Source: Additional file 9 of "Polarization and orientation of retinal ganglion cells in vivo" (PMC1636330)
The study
The authors use 4D (time-lapse confocal) microscopy in live zebrafish embryos to follow how retinal ganglion cells (RGCs) take shape and form axons, and ask how the surrounding neuroepithelium affects this.

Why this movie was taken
It shows the retina of a heart and soul (has) mutant, which lacks the polarity kinase aPKC-λ and has disrupted neuroepithelial polarity. The embryo was injected with ath5:gap-gfp plasmid, so only some cells are labelled. The ath5 promoter is active in RGC precursors; the membrane-targeted GFP (shown in grey) outlines cells, and rising GFP is taken as an indicator of RGC fate. Single panel; in the first frame dashed lines and text mark the apical and basal sides of the retina and the lens. Arrowheads and letters (a, b series) mark the cells being followed. Images are probably projections of confocal stacks. Starts at 32 hours post-fertilization; the clock is hours:minutes:seconds, about 10 min per frame, for 25 h 40 min. Scale bar 15 µm.

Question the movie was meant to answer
How do labelled cells at different positions in this mutant retina behave over time, in division, location, shape and process growth?

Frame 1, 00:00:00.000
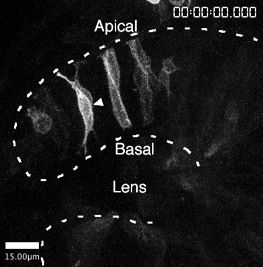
The zebrafish retina at 32 hpf is a neuroepithelium whose progenitors span from the apical surface, facing the pigment epithelium, to the basal surface beside the lens. Normally nuclei migrate between these surfaces and divide apically. Newborn RGCs switch on ath5, move their cell bodies basally while still attached by processes, grow an axon along the basal surface and withdraw the apical process. aPKC-λ helps maintain the apical domain and junctions that anchor this architecture. The has mutant therefore tests whether ath5-expressing cells can still divide, settle and orient their axons when those cues are disturbed.

At the start, polarity loss is not uniform. Several cells still look neuroepithelial: two columns of membrane GFP run from the apical border most of the way to the basal one. The arrowheaded cell has a spindle-shaped body in mid-epithelium, a thin basal process and a forked apical end, though a second overlapping cell could explain the fork. It is the brightest, suggesting stronger ath5 activity, although plasmid dose also varies between cells. Other cells show no clear attachment: a small, irregular one with short processes, and a rounded one near the retinal margin, perhaps detached or preparing to divide. No axon is evident. The dark areas presumably hold unlabelled cells.

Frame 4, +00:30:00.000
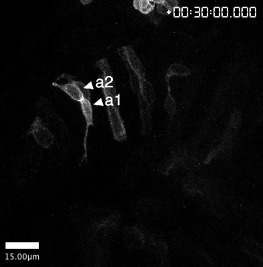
The arrowheaded precursor divides within the epithelium rather than at the apical surface. It rounds up by 10 min, presumably for mitosis, about 12 µm short of its apical tip, and by 20 min has become two daughters, a1 and a2. Retinal progenitors normally carry their nuclei to the apical surface to divide, so loss of aPKC-λ has probably weakened the apical centrosome and junction anchoring that sets this site, though one division cannot prove it.

Thin apical and basal processes persist through rounding, and the daughters lie roughly along the apicobasal axis. a2 is continuous with the apical process and a1 with the basal one, so the split probably shared them unequally. Both daughters are re-elongating by 30 min, and neither has an evident axon.

A fainter cell stays behind the pair with its own processes, so the earlier "fork" was most likely two overlapping cells. The final dimming affects every cell, so it does not indicate falling ath5 activity.

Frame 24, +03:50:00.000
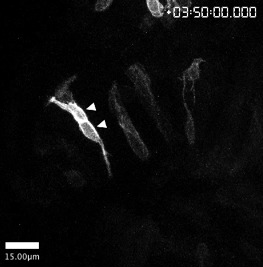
Both daughters rebuild a neuroepithelial shape, so each keeps its apicobasal axis even though they were born away from the apical surface. From about 1 h 40 min a second basal process appears beside the original, and by 2 h 40 min two strands run basally while two others, one per daughter, probably, converge on the same apical endpoint. The unequal inheritance I inferred earlier therefore did not last: a1 apparently regained an apical process and a2 a basal one, although overlap blurs which strand belongs to which cell.

Other progenitors still divide apically. The fainter cell behind the pair rounds up beside their apical endpoint at 1 h 20 min, and by 1 h 50 min a membrane splits it into two cells, which then spread. In a neighbouring column a cell rounds at the apical end by 3 h 30 min and looks two-lobed 10 min later, probably a second apical mitosis. Loss of aPKC-λ therefore makes the division site variable rather than abolishing the apical one.

The pair brightens steadily while its labelled neighbours do not, suggesting rising ath5 activity and RGC commitment in both sisters. Their bodies stay mid-epithelium, with most of their displacement shared by neighbouring cells, and neither has an evident axon. Elsewhere, a small apical cell sprouts fine processes, and the slender body below it drifts farther away, still joined by a thin strand.

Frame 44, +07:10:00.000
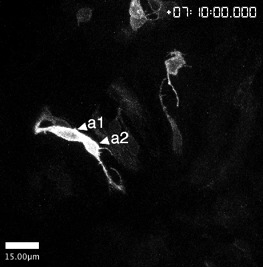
The two sisters appear to trade places. At division a2 lay on the apical side, but from about 5 h 30 min the two bodies overlap, by 6 h 40 min they lie side by side, and at 7 h 10 min a2 is basal to a1. Probably a2's nucleus and soma moved along its regained basal process, as newborn RGCs normally do, although overlap hides the passage itself.

Both remain within the column, whose apical endpoint persists. Their GFP keeps rising, consistent with strengthening ath5 activity. Short protrusions sprout from basal process and somata after 4 h 20 min, and the basal tip is now spread, with a looping side branch. This may be exploration before axon growth; no definite axon has formed.

A second non-apical division occurs in the neighbouring column: a cell in its basal half balloons out at 4 h 50 min, is two-lobed at 5 h and has re-elongated 10 min later. The next column holds a large rounded body at its apical end between about 5 h 30 min and 6 h, possibly an apical mitosis, but no daughters are resolved. The small apical cell sends a process basally, roughly 30 µm by 6 h, then retracts about half, suggesting an unstable outgrowth.

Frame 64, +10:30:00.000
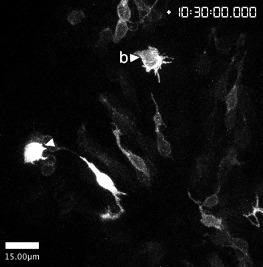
The sisters now part ways, in opposite directions along one axis. The distance between their somata grows from about 13 µm at 7 h 10 min to 26 µm by 8 h 20 min and 35 µm at the end, as a2's soma moves basally and a1's shifts to the apical end. a2 behaves like a normal newborn RGC: it keeps a spindle shape, and its trailing apical process thins until only a faint strand reaches toward a1. From about 10 h its basal process bends sharply and its spread tip extends sideways, perhaps a nascent axon turning along the basal surface.

a1 sprouts apical filopodia, then rounds up by 10 h to 10 h 20 min, having apparently lost most of its basal attachment, and bears short spikes again at 10 h 30 min. Rounding at the apical side is what a progenitor does when it enters mitosis; a retracting, misplaced RGC is the other possibility. Just basal to it, a faint cell becomes a smooth sphere at 10 h 10 min and two touching spheres at 10 h 30 min, so mitosis is certainly under way in this marginal region.

Cell b, the small apical cell, withdraws its basal process by 8 h 20 min and becomes brighter and multipolar. More elongated neighbours now appear, through ath5 onset or tissue drift, so polarity loss remains patchy.

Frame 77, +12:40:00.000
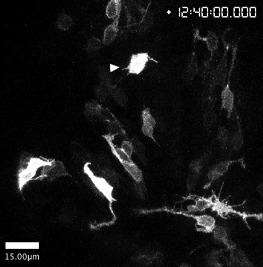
A1 completes mitosis: at 10 h 40 min the rounded cell has become two daughters, both arrowheaded, which stay joined or overlapping near the apical border, one with a process pointing inward. One sister of the first division thus stayed a progenitor while a2 took an RGC course. In wild-type zebrafish, ath5 is likewise expressed before divisions that yield an RGC, and the other daughter is usually a progenitor that divides again (PMC3485567), so this asymmetry need not come from the mutation.

Division continues in several places. Beside a2, a column cell rounds by 12 h 10 to 12 h 20 min and is two clear spheres at 12 h 30 min, in mid-epithelium: another non-apical division. A slender mid-epithelial cell pulls in its apical process, rounds at 11 h on a thin basal process and respreads by 11 h 20 min. b withdraws its spikes into a smooth sphere by 10 h 50 min, then respreads and brightens. Mitosis is likely in both, but their daughters are not resolved.

a2 loses its strand toward a1, and its apical end briefly branches, then hooks. Its bent basal process barely lengthens, so any axon is paused or its tip lies outside the imaged volume. A faint cell beside a1's daughters sends a fine process basally from about 11 h 10 min. A basal cell extends a process some 30 µm along the basal side, mostly between 11 h 10 min and 12 h: probably an axon. A filopodia-rich structure arriving from the edge may be another cell's growth cone.

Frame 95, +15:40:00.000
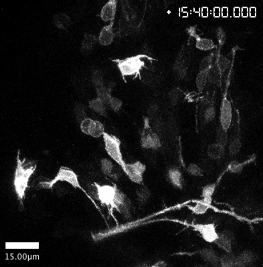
RGC axons are now converging on one basal site despite the missing aPKC-λ. The filopodia-rich structure was a growth cone: it pauses about an hour beside the basal somata, then advances by 14 h 10 min, leaving a smooth axon that joins the basal cell's axon. Both merge where a2's bent process ends, so a2's tip may already have reached the optic nerve head, where fibres leave the imaged volume.

A fainter cell between a2 and a1's bright, spiky daughters brightens and sends a thin process to the same bundle, growing roughly 23 µm long, mostly from 13 h 40 min. Its soma starts beside a1's daughters, so a cell near the apical border can still send a process to the basal site. a2 pulls in its apical process and becomes compact and spiky, as maturing RGCs do, perhaps beginning dendrites.

The a1 daughters, and b in the more distant apical position, extend and withdraw filopodia without an axon. Since their neighbour does reach the bundle, cell state may matter as much as distance from basal cues. Two contiguous spheres near a column's apical end by 15 h 30 min are probably newly divided sisters.

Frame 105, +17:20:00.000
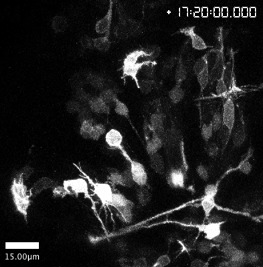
The committed RGCs are now elaborating processes while other ath5-expressing cells still seem to enter mitosis. The cell between a2 and a1's daughters brightens strongly, and its soma shifts toward a2 while its axon stays attached to the basal bundle and thickens. This fits stronger ath5 activity and RGC maturation. a2 grows a bundle of fine processes about 13 µm long from its apical side and more from its basal side. These may be early dendrites; in wild-type zebrafish, young RGCs also extend dendrites both apically and basally before becoming apically biased (PMC2988773), so bidirectional outgrowth is not itself a mutant defect.

A mid-epithelial spindle cell sheds its spikes from about 16 h 30 min and becomes a smooth sphere by 17 h 20 min: probably another non-apical mitosis, though no daughters are visible yet. A strand joins it to a separate bright soma lying basally, so the thin process may belong to either cell.

b, still near the apical border, extends a process roughly 13 µm by 16 h 30 min, then shortens it from 16 h 50 min. Meanwhile a filopodia-rich structure, probably a growth cone, advances about 19 µm across the columns, away from the basal bundle's endpoint. If it lies within this epithelium, that axon is misrouted; its cell of origin is unclear.

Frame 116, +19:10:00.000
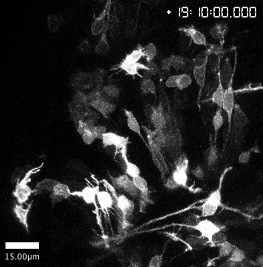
Both non-apical division and RGC maturation continue side by side. The rounded mid-epithelial cell is two touching spheres at 17 h 30 min, confirming mitosis, and the daughters respread together by 18 h 10 min as one irregular bright mass. The bright soma further down the strand was there before the division and holds its place, so it is a neighbour rather than a daughter moving basally. A fainter cell also rounds by 18 h 20 min and is partitioned into two daughters by 18 h 40 min, side by side and roughly 15 µm below neighbouring apical endings. Non-apical progenitors have also been reported in the normal zebrafish retina (PMC5356445), so these later divisions cannot be blamed on lost polarity with certainty.

a1's two daughters draw apart into separate bodies between about 17 h 50 min and 18 h 40 min without fresh rounding, which fits their birth in the earlier division. The upper one extends branches.

The axon-bearing cell closes on a2, both somata becoming compact with fine apical and basal processes, still unrestricted. A basal RGC retracts its apical process by about half, mostly after 18 h 20 min, while keeping its axon: normal detachment despite lost aPKC-λ. The stray growth cone continues away and apparently leaves the field, leaving a smoother axon shaft.

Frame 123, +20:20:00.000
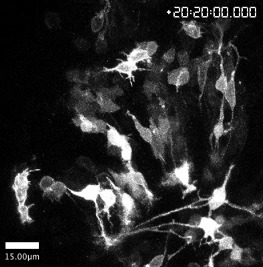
The RGCs are now refining rather than adding processes. a2 and its axon-bearing neighbour lose most of their fine apical and basal neurites, while a thick trunk to the basal exit site persists, consistent with transient neurites being pruned around a stabilised axon. A growth cone from deeper basal cells also advances into the existing bundle by about 20 h, leaving a thin axon. Convergence on this site thus still works without aPKC-λ. The stray axon's shaft vanishes by 20 h, while the columns it crossed stay visible: it probably retracted or left the volume.

A neighbouring bright soma moves apically by roughly 9 µm until it touches the daughters of the earlier non-apical division, so soma movement here is not simply basalward. The fainter sister pair stays together and sprouts a short basal process.

b opens into two spiky bodies by about 20 h to 20 h 20 min, without rounding again since about 11 h, so its rounding then probably was a division. Neither has an axon. a1's upper daughter withdraws its long branches, and a faint cell beside it becomes a sphere by 20 h 20 min, perhaps entering mitosis. Elsewhere, columnar cells keep their apical attachments.

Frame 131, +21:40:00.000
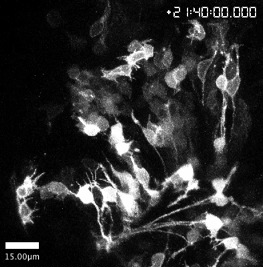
Mitosis, soma translocation and axon outgrowth continue together. In mid-epithelium a labelled cell rounds by 20 h 50 min and becomes two touching daughters by 21 h 10 min, then respreads: another non-apical division. An adjacent spindle cell overlaps it, so the thin apical and basal processes there may not be the dividing cell's. The faint sphere beside a1's daughters becomes two small spheres at 20 h 50 min, so a cell close to the apical border divides at the same time.

A bright basal cell sends out a new process, which lengthens to about 14 µm from 21 h 10 min, running beside existing axons toward their common endpoint. It is probably a new RGC axon, so basal guidance still works locally.

a2 and its neighbour keep their basal trunks and sprout a fresh fan of apical neurites. The earlier pruning was therefore temporary, and outgrowth now looks apically biased, as expected of early dendrites.

In the intact columns, one soma moves roughly 6 µm basally on long apical processes, resembling normal translocation. a1's two daughters and b's two descendants keep sprouting and shortening side processes within tens of minutes, so their outgrowth remains unstable.

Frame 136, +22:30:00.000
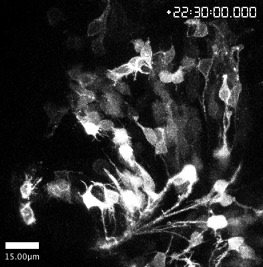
A basal RGC completes its link to the axon bundle while a columnar cell lets go apically, two normal steps of RGC maturation despite lost aPKC-λ. The process that began at 21 h 10 min lengthens between 21 h 40 min and 22 h 10 min and then runs into the bundle near its exit site, supporting its identity as an axon.

In the more intact columns, the bright spindle cell withdraws its apical process by about 9 µm, mostly from 22 h to 22 h 20 min, leaving a blunt tip while its basal process stays. Its soma sinks about 4 µm, though part of that is shared drift. Detachment probably frees it to translocate basally.

a2 and its neighbour lose or shorten many apical neurites, leaving an arch between them, and short basal neurites reappear. The apical bias I proposed was therefore premature; these neurites keep turning over while the basal trunk persists.

a1's descendants draw apart near the apical border, still without axons, and the fainter cell beside a2 loses its tapered contact with it.

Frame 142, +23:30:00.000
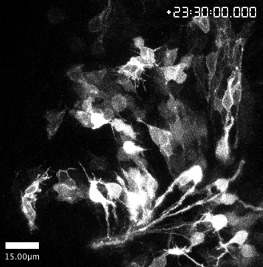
The RGCs keep their axons while pruning apical neurites: the long, tapered ones above the central basal cluster shorten over the hour, and the trunks into the basal bundle persist. a2 and its neighbour still carry a few apical processes, so pruning is not uniform.

Less anchored cells reorient instead. A bright cell apical to that cluster appears to lose its basal strand between about 22 h 50 min and 23 h 10 min, then sprouts a pointed process sideways, about 6 µm long by 23 h 30 min. Overlap could have created the strand, but the lateral outgrowth suggests basal polarity is not fixed there.

In the columns, the spindle cell's apical process now reaches roughly 14 µm from the soma, against about 8 µm before. The detachment I described was therefore probably temporary, unless a neighbour overlaps it.

Two touching smooth cells near the apical endings respread, as daughters do after mitosis, though no division was seen here. a1's descendants elongate and regain contact, still without axons.

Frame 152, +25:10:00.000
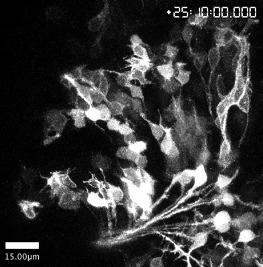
Misplaced cells are still moving and repolarizing while more axons reach the exit site. a1's upper daughter extends a long process toward a2's faint neighbour by 23 h 40 min. Its soma then follows by roughly 10 µm by 24 h 40 min, leaving its sister behind, which suggests process-led migration across the epithelium.

A bright mid-epithelial cell builds a straight apical process from 23 h 50 min, about 17 µm long now, and shows a thin basal one, so radial shape can re-form without aPKC-λ. The sideways process I took as reorientation was gone by 23 h 50 min, so it was transient.

a2's apical neurites branch richly again, possibly as early dendrites. A growth cone from deeper cells advances about 10 µm into the bundle, while a nearby RGC smooths its soma but keeps its axon.

The columns retain long apical processes, consistent with temporary detachment. At their apical end, a cell rounds by 24 h 20 min and looks bilobed by 24 h 40 min, probably an apical mitosis.

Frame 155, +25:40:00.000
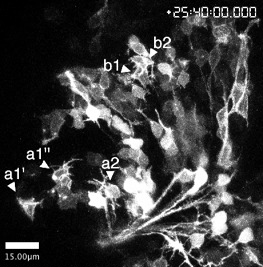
By the end, the two sisters have reached different outcomes: a2 keeps a basal trunk toward the axon bundle, while a1's spiky daughters, a1' and a1'', show no definite axon. The labels b1 and b2 in the other apical spiky group support the view that b also divided. Neither pair has an evident axon, so apical position and absence of an axon go together here, but that is only a correlation, and a1's daughters may not be RGCs at all.

Neurites still turn over within minutes. a2's apical branches lengthen by 25 h 20 min, then shorten, and a1'' sends out a long filopodium. The mid-epithelial cell with the rebuilt apical process sprouts a basal spike, shortens it, then fans out several beside its thin basal process.

In the columns, one basal process withdraws roughly 9 µm while apical attachments persist. Without aPKC-λ, the retina can still make RGCs and guide axons basally, apparently where cells reach basal cues, but it places and divides cells unreliably.

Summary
Retinal progenitors normally span apical to basal, divide apically, and produce RGCs that move basally and send axons along the basal surface. Without aPKC-λ, these steps become unreliable but are not abolished. At 0 h some labelled cells still spanned much of the epithelium. The arrowheaded precursor rounded at 10 min and by 20 min had divided about 12 µm short of its apical tip. Both daughters regained elongated shapes and brightened. From about 7 h, a2 moved basally while a1 moved apically, rounded and divided by 10 h 40 min. Division sites were mixed: a neighbour of the pair divided at the apical border by 1 h 50 min, while other cells divided within the epithelium at 5 h, 12 h 30 min, 17 h 30 min and 21 h 10 min. Between roughly 11 and 16 h, RGC axons and growth cones converged on one basal site, probably the optic nerve head, which a2's basal process also reached. Neurites grew and retracted to the end, while the main axon trunks persisted. At 25 h 40 min, a1', a1'', b1 and b2 were spiky and showed no evident axon.

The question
The movie answers this partly. Cells near the basal side, including a2, became compact and kept processes in the common axon bundle (17 h 20 min to 25 h 40 min). Cells near the apical border, a1 and b, became rounded or multipolar (10 to 11 h) and gave rise to labelled pairs that extended and withdrew processes without an evident axon (25 h 40 min). a1's division is clear; b's is inferred from its rounding near 10 h 50 min, its opening into two bodies by about 20 h 20 min and the final labels. Mid-epithelial cells could divide in place, but apical divisions also occurred. Position goes with axon formation only loosely: a cell that began beside a1's daughters sent an axon-like process to the basal bundle by 15 h 40 min and its soma followed toward a2. Cause is not shown: this movie has no wild-type cells to compare, the fate of the axonless cells is unknown, and overlap may hide thin processes. Other work found apically misplaced RGCs in this mutant with a long, presumed axon (PMC2988773), so apical position need not prevent one.

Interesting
First, bright ath5 reporter did not mean cell-cycle exit: a1 divided again, while its similarly bright sister a2 was not seen to divide. I am confident of the division. In wild-type zebrafish, ath5-expressing progenitors also divide to give an RGC whose sister is usually a progenitor that divides again (PMC3485567), so this asymmetry may have survived the loss of polarity. GFP may simply be inherited and persist in a1. Imaging ath5 and cell-cycle reporters together in both genotypes would test this.

Second, axons converged on one basal site despite disturbed polarity, so exit cues probably survive locally, perhaps helped by residual or related aPKC. Convergence is clear; the mechanism is a guess. Wild-type RGCs transplanted into this mutant retina also end up misplaced (PMC2988773), which points to the surroundings for cell position. Imaging their axons in such chimeras, and in the reverse, while labelling laminin and the optic nerve head, would extend this to guidance.

Third, a misplaced cell, a1'', sent out a long process by 23 h 40 min and its soma followed by about 10 µm in the next hour. This suggests process-led migration, with moderate confidence because crowding could also move it. Labelling nuclei, centrosomes and actin, and cutting the process by laser, could distinguish pulling from passive displacement.

